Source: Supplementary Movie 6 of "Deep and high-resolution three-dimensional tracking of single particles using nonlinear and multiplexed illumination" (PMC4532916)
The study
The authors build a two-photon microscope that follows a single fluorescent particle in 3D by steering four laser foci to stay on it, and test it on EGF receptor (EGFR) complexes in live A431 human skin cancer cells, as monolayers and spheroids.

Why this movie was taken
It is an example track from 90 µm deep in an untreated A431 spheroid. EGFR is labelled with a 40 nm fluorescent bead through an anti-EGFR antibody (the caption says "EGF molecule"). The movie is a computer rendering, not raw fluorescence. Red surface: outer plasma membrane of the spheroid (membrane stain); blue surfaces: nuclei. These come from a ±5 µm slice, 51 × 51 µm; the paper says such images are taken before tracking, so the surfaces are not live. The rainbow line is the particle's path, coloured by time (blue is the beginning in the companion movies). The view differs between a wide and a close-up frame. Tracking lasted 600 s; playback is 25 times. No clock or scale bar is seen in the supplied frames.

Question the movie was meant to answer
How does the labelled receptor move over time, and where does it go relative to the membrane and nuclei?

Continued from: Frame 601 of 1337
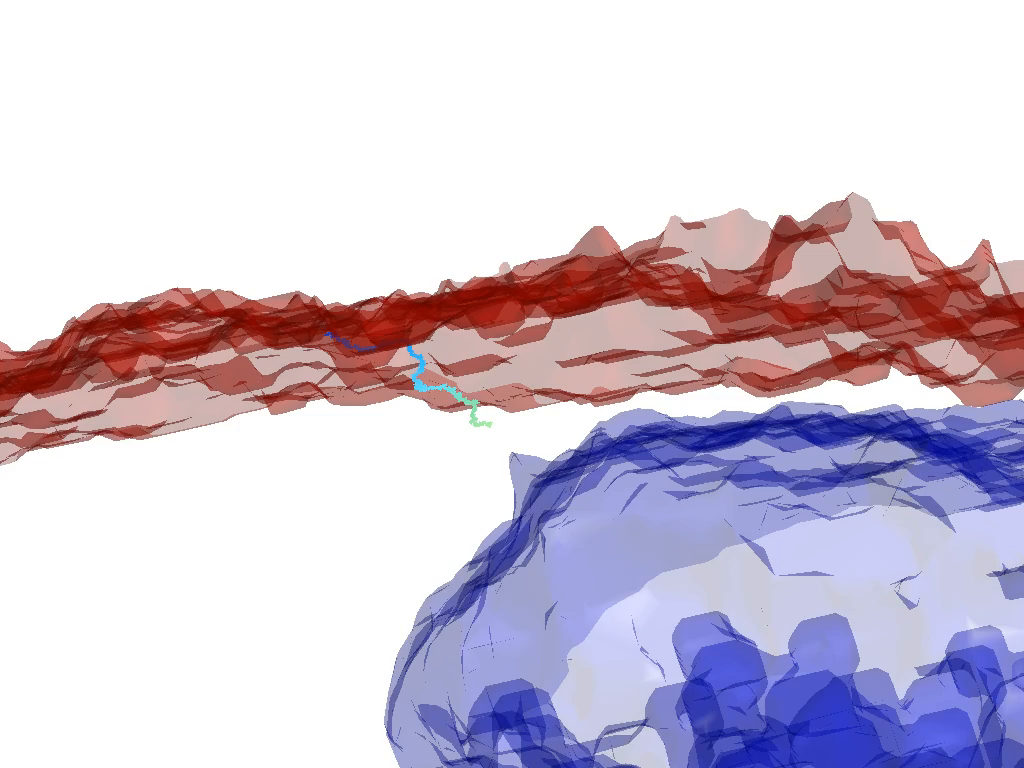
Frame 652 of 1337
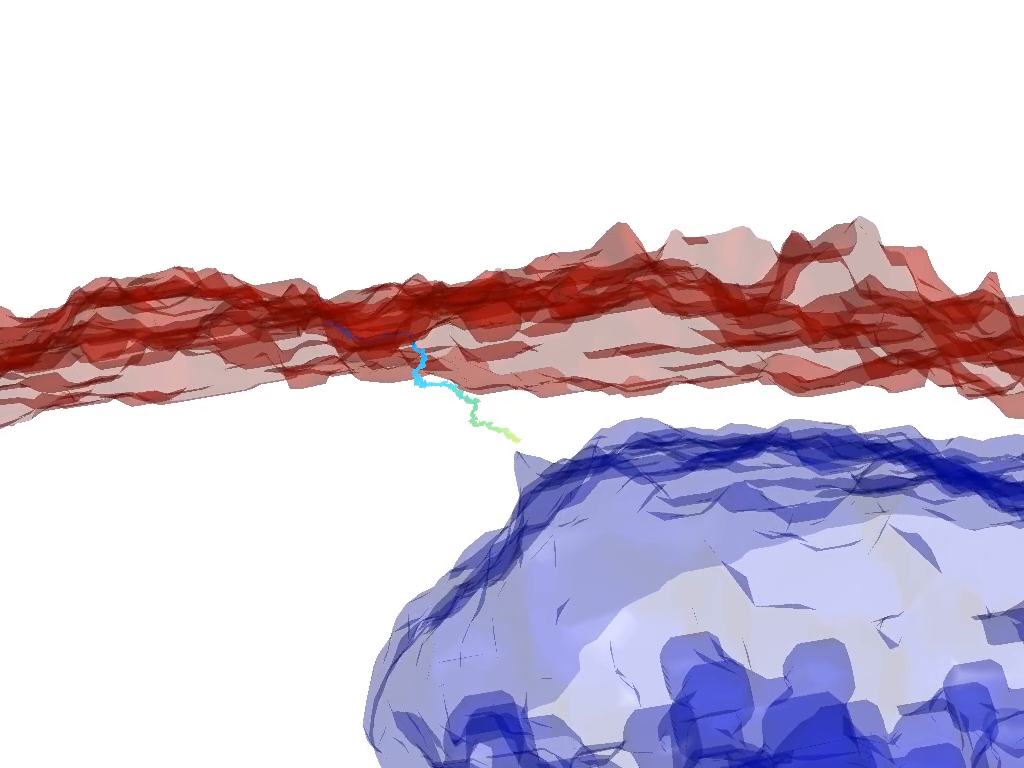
The EGFR complex continues through the unstained gap toward a pointed projection on the end of the nucleus, moving inward and along the boundary without visibly doubling back. Its trail adds a short, slightly kinked stretch, growing somewhat faster at first than later, and ends near the projection without touching it.

The case for internalisation strengthens modestly. As the view turns, the gap between membrane and nucleus opens and the complex stays clear of the membrane's drawn edge. The knot from its earlier pause now lies at that edge rather than well inside the band, so entry may have begun there, and I may have dismissed an endocytic pit too early.

The advance is probably only about a micrometre in some 40 seconds, far below typical motor speeds. A small endosome creeping through crowded cytoplasm, with brief or hindered motor pulls, would fit. Unrendered membrane beyond the slice or between cells, and drift, remain possible, and approaching the nucleus does not show nuclear targeting.

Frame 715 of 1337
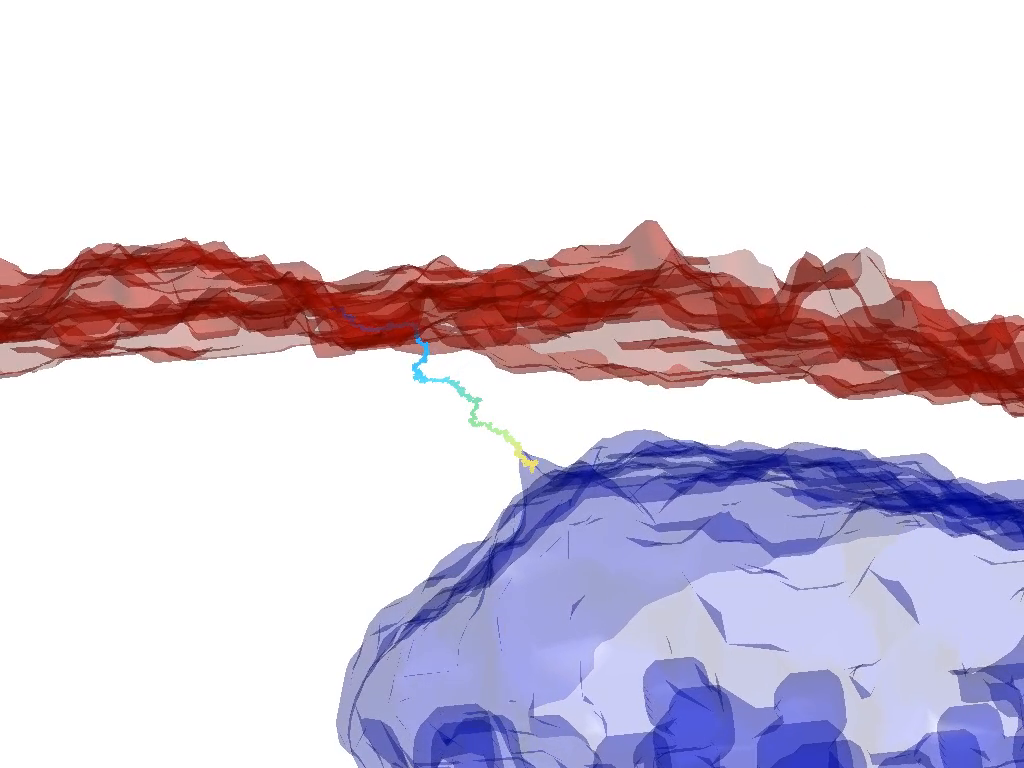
The EGFR complex has now reached the nucleus's outline, and it keeps advancing at about the pace at which it crossed the gap. Its trail runs inward to the tip of the pointed projection and on over it, becoming thicker and more jagged, with a small branched end. Local jitter is therefore added to continuing progress rather than replacing it. An endosome moving through the crowded region beside the nuclear envelope, with brief contacts to cytoskeleton or endoplasmic reticulum, could behave this way. The overlap is only along the line of sight and does not show nuclear entry: a 40 nm bead with its antibody is about at the limit of a nuclear pore, where cargo of up to 39 nm has been reported [PMC3814595], and an endosome is usually larger. The projection itself may be a reconstruction artefact.

Internalisation is now better supported. Seen more edge-on, the membrane band narrows and the earlier pause lies clear of its inner edge, so gliding along this rendered membrane at another depth explains the path less well. I was therefore probably wrong to dismiss the earlier inward turn, which may have been the start of entry. Unrendered cell-cell membrane and drift remain possible.

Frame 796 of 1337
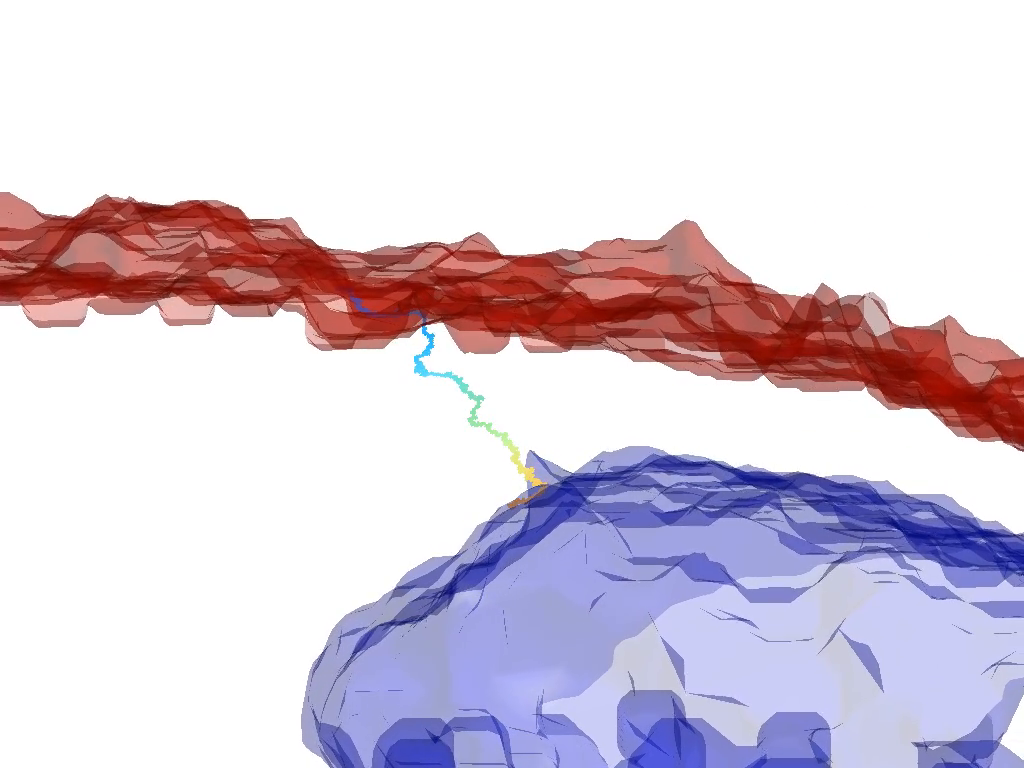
The EGFR complex lingers at the nuclear edge, then is deflected and slides along it. Its trail first creeps a little further inward over the base of the pointed projection, then turns sharply and runs back toward the blunt end of the nucleus, following the nuclear outline. This reversal along the boundary ends the mostly one-way progress since the surface and weakens uniform drift further. It suggests that the nucleus acts as a barrier. An endosome carrying the receptor could be skirting the nuclear envelope, perhaps along microtubules or endoplasmic reticulum, which are often dense there.

The new stretch looks smoother than the earlier path, as a brief motor pull might make it, but it is short and may be foreshortened. It appears dimmed through the translucent nuclear surface, so it may lie behind or just beneath the drawn surface; given the stored map's uncertainty, that does not establish nuclear entry. The knot I described last time was only a temporary hold, not stable tethering.

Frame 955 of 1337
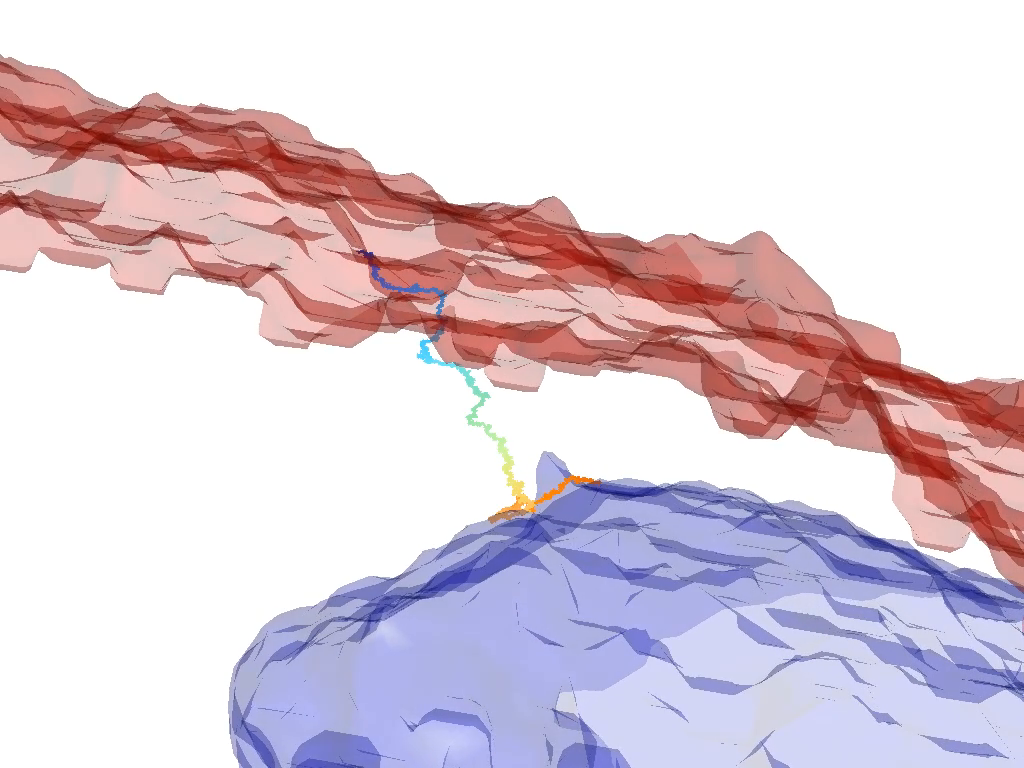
The EGFR complex turns back, lingers, and then runs the other way along the nucleus. In roughly the first third of the interval it retraces its excursion along a slightly offset line, so the trail thickens rather than lengthens, and it reaches the earlier knot. It jitters there until a little past the middle of the interval. It then leaves across the base of the pointed projection and continues along the nuclear face nearest the spheroid's membrane in a stretch with only small kinks. My last note made too much of the slide toward the blunt end, which was only a short excursion.

Moving both ways along one boundary fits an endosome on microtubules beside the nuclear envelope, where dynein and kinesin can alternate. Hindered diffusion along the nucleus fits as well, because the last run takes about a minute to cover only a few micrometres, far too slow for an uninterrupted motor run. Most of the new stretch is not dimmed by the nuclear surface, so nothing nuclear lies in front of it and it probably runs outside the nucleus, which weakens nuclear entry.

The tilted view again overlaps the early path with the membrane, so the point of internalisation remains uncertain. The end of the path lies at the nuclear outline, with an unstained gap between it and the membrane.

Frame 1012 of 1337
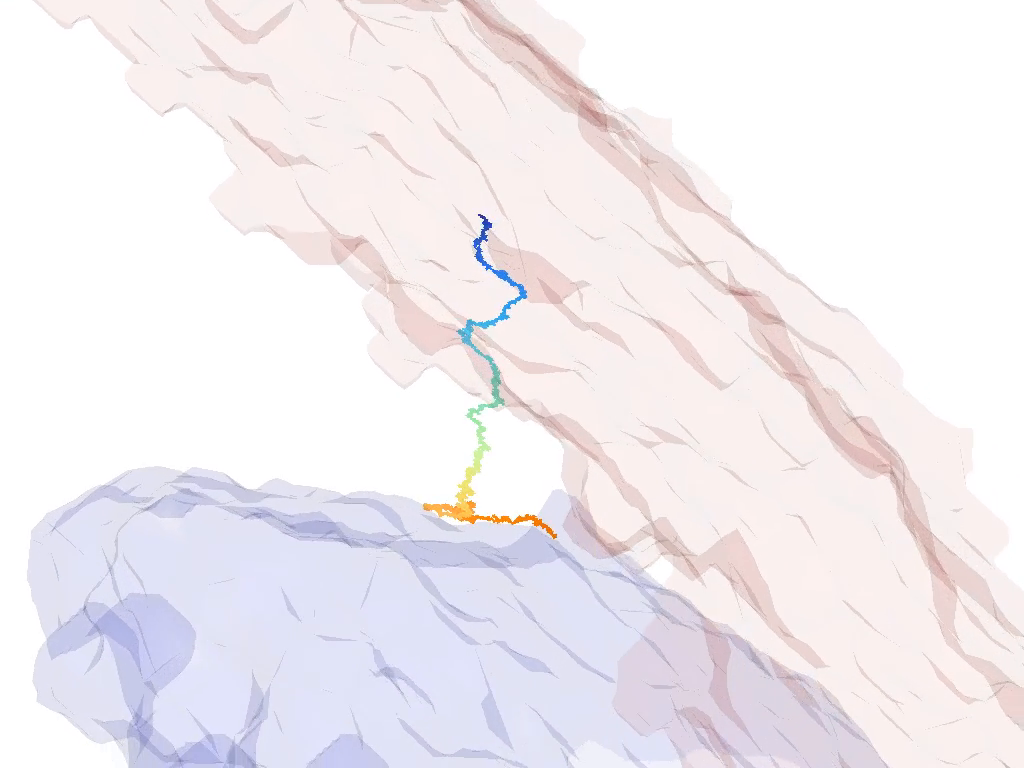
The EGFR complex makes no further progress. Its trail still ends just beyond the pointed projection on the nucleus, and no new knot of jitter forms there. A bead held in a live cell should still jitter, so the displayed path has stopped while the view turns, probably because the recording is complete, and this is not evidence of tethering.

The new angle does add depth information. The outward and return stretches beside the nucleus still lie nearly along its outline, so the complex probably did travel along the nuclear surface in three dimensions. The excursion toward the blunt end, dimmed earlier, comes to lie right at the outline. The dimming therefore probably arose because part of the nucleus stood in front of it, not because the complex had entered. This fits an endosome moving both ways beside the nuclear envelope, without separating motor movement on microtubules from hindered diffusion. The end of the path overlaps the nuclear edge slightly but stays separated from the membrane by an unstained gap, so the complex had not returned to the rendered surface. The early path and its pause again overlap the membrane, leaving the point of entry unresolved.

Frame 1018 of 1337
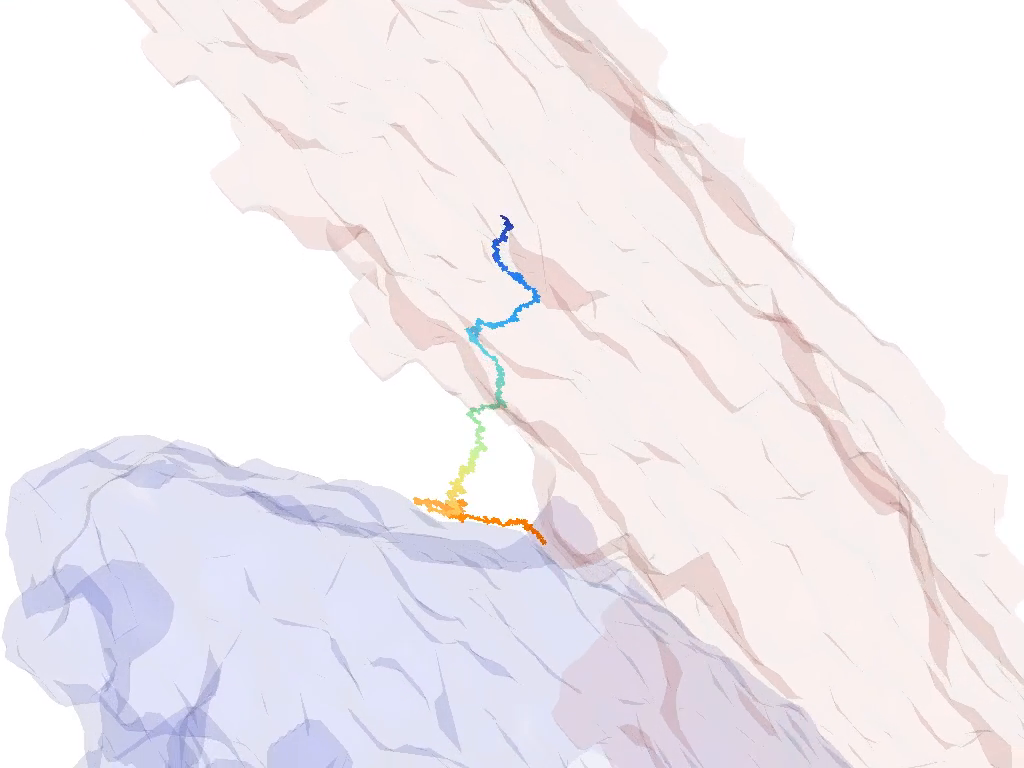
The EGFR complex shows no new movement. Its trail keeps the same endpoint and shape while the view turns a few degrees, so the displayed path is still stopped, and the lack of progress says nothing about tethering.

The outward and return stretches stay close to the nuclear outline through this small turn. The knot and the excursion toward the blunt end now lie just outside that outline, against an unstained background. That puts them beside the stored nuclear surface rather than within it and supports travel alongside the nucleus, in an endosome drawn by motors or diffusing with hindrance. Only the end of the trail still overlaps the nuclear edge, so it shows neither entry into the nucleus nor contact with its envelope.

The rounded nuclear projection now shifts across the membrane band and sits just past the trail's end, well away from the knot. The knot's apparent position over its tip, and the complex's later passage across its base, were therefore probably line-of-sight overlap rather than real encounters.

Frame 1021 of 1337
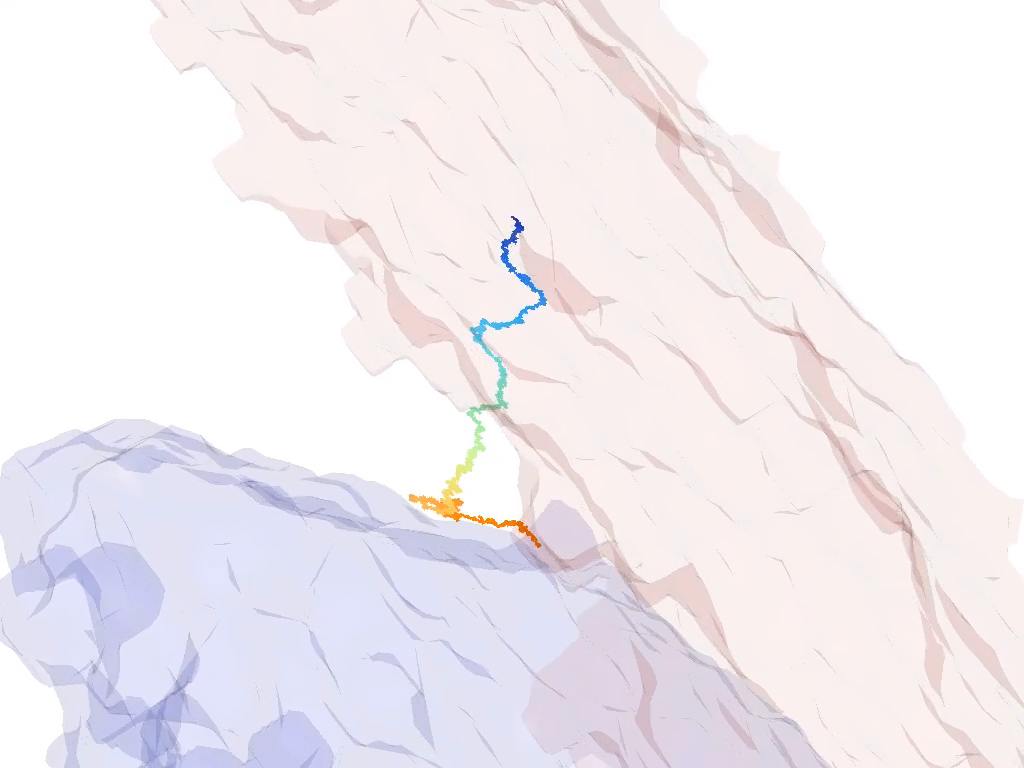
The EGFR complex shows no movement, and its trail ends at the same place beside the nucleus while the view turns slightly. This step alone is too short to tell, but the trail has kept one endpoint for about as many frames as its whole last run took to draw. The displayed path has therefore stopped, and its stillness shows neither tethering nor a biological pause.

The endpoint now lies where the nucleus and the edge of the spheroid's membrane overlap along the line of sight. That overlap comes from the turn: when the path stopped growing, the same endpoint lay at the nuclear outline with an unstained gap between it and the membrane. The complex's latest run therefore continued beside the nucleus and did not bring it back to the rendered cortex, so recycling to the surface is not supported. Nuclear entry is not shown either.

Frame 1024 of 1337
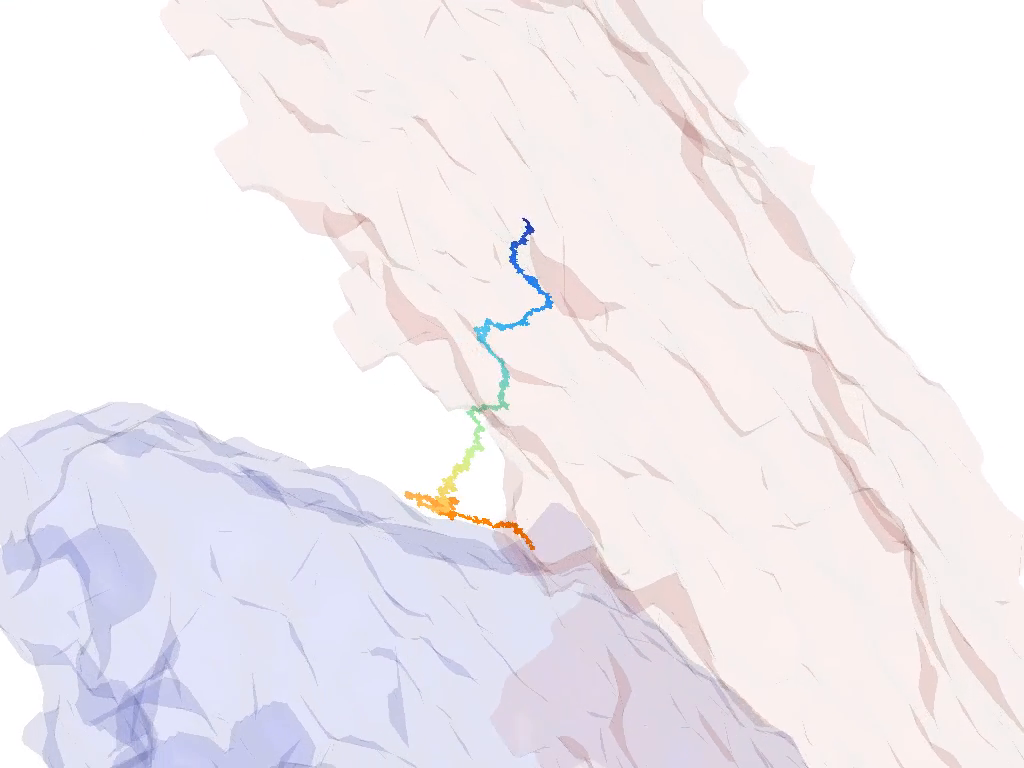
The EGFR complex shows no movement: its trail ends at the same place beside the nucleus, and the slight shifts along the whole path match the turning view. The track has therefore probably been drawn in full, and nothing here tests whether the complex was held.

The small turn leaves a thin unstained gap between the nuclear outline and both the knot and the first part of the last run. The complex therefore travelled just outside the stored nuclear surface, close enough that the map's uncertainty and any drift could hide contact with the envelope. The endpoint itself still overlaps nucleus and membrane edge in this view, but it lay clear of the membrane when last seen from a less oblique angle. An endosome remaining beside the nucleus is therefore the better reading, and neither nuclear entry nor recycling is shown.

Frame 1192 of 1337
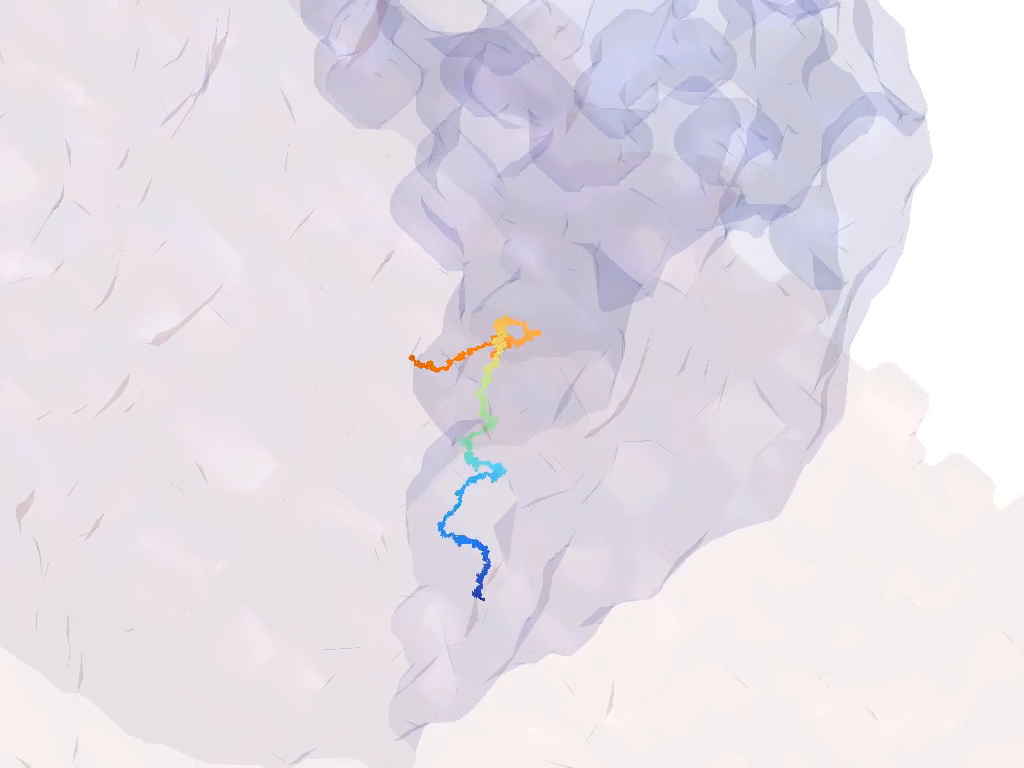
The EGFR complex shows no new movement. Its last branch keeps the same bent end while the view turns through a large angle, for a time that would otherwise represent over two minutes of tracking. The displayed path is therefore finished, and this says nothing about tethering.

The new angle shows the spheroid's membrane broadly face-on, and in it the knot beside the nucleus opens into a small loop with a side branch. The complex probably wandered locally there rather than retracing a single line, so I leaned too hard on two-way microtubule transport; hindered diffusion, or an endosome switching tracks, now fits as well.

The route from the start to the knot still looks long in this view, so much of the travel ran parallel to the membrane. A face-on view cannot show depth, so this adds a sideways component without removing the inward one seen when the membrane was nearly edge-on. The complex therefore moved obliquely, along the surface as well as into the cell. The whole track now overlaps the nucleus along the line of sight, which does not show nuclear entry.

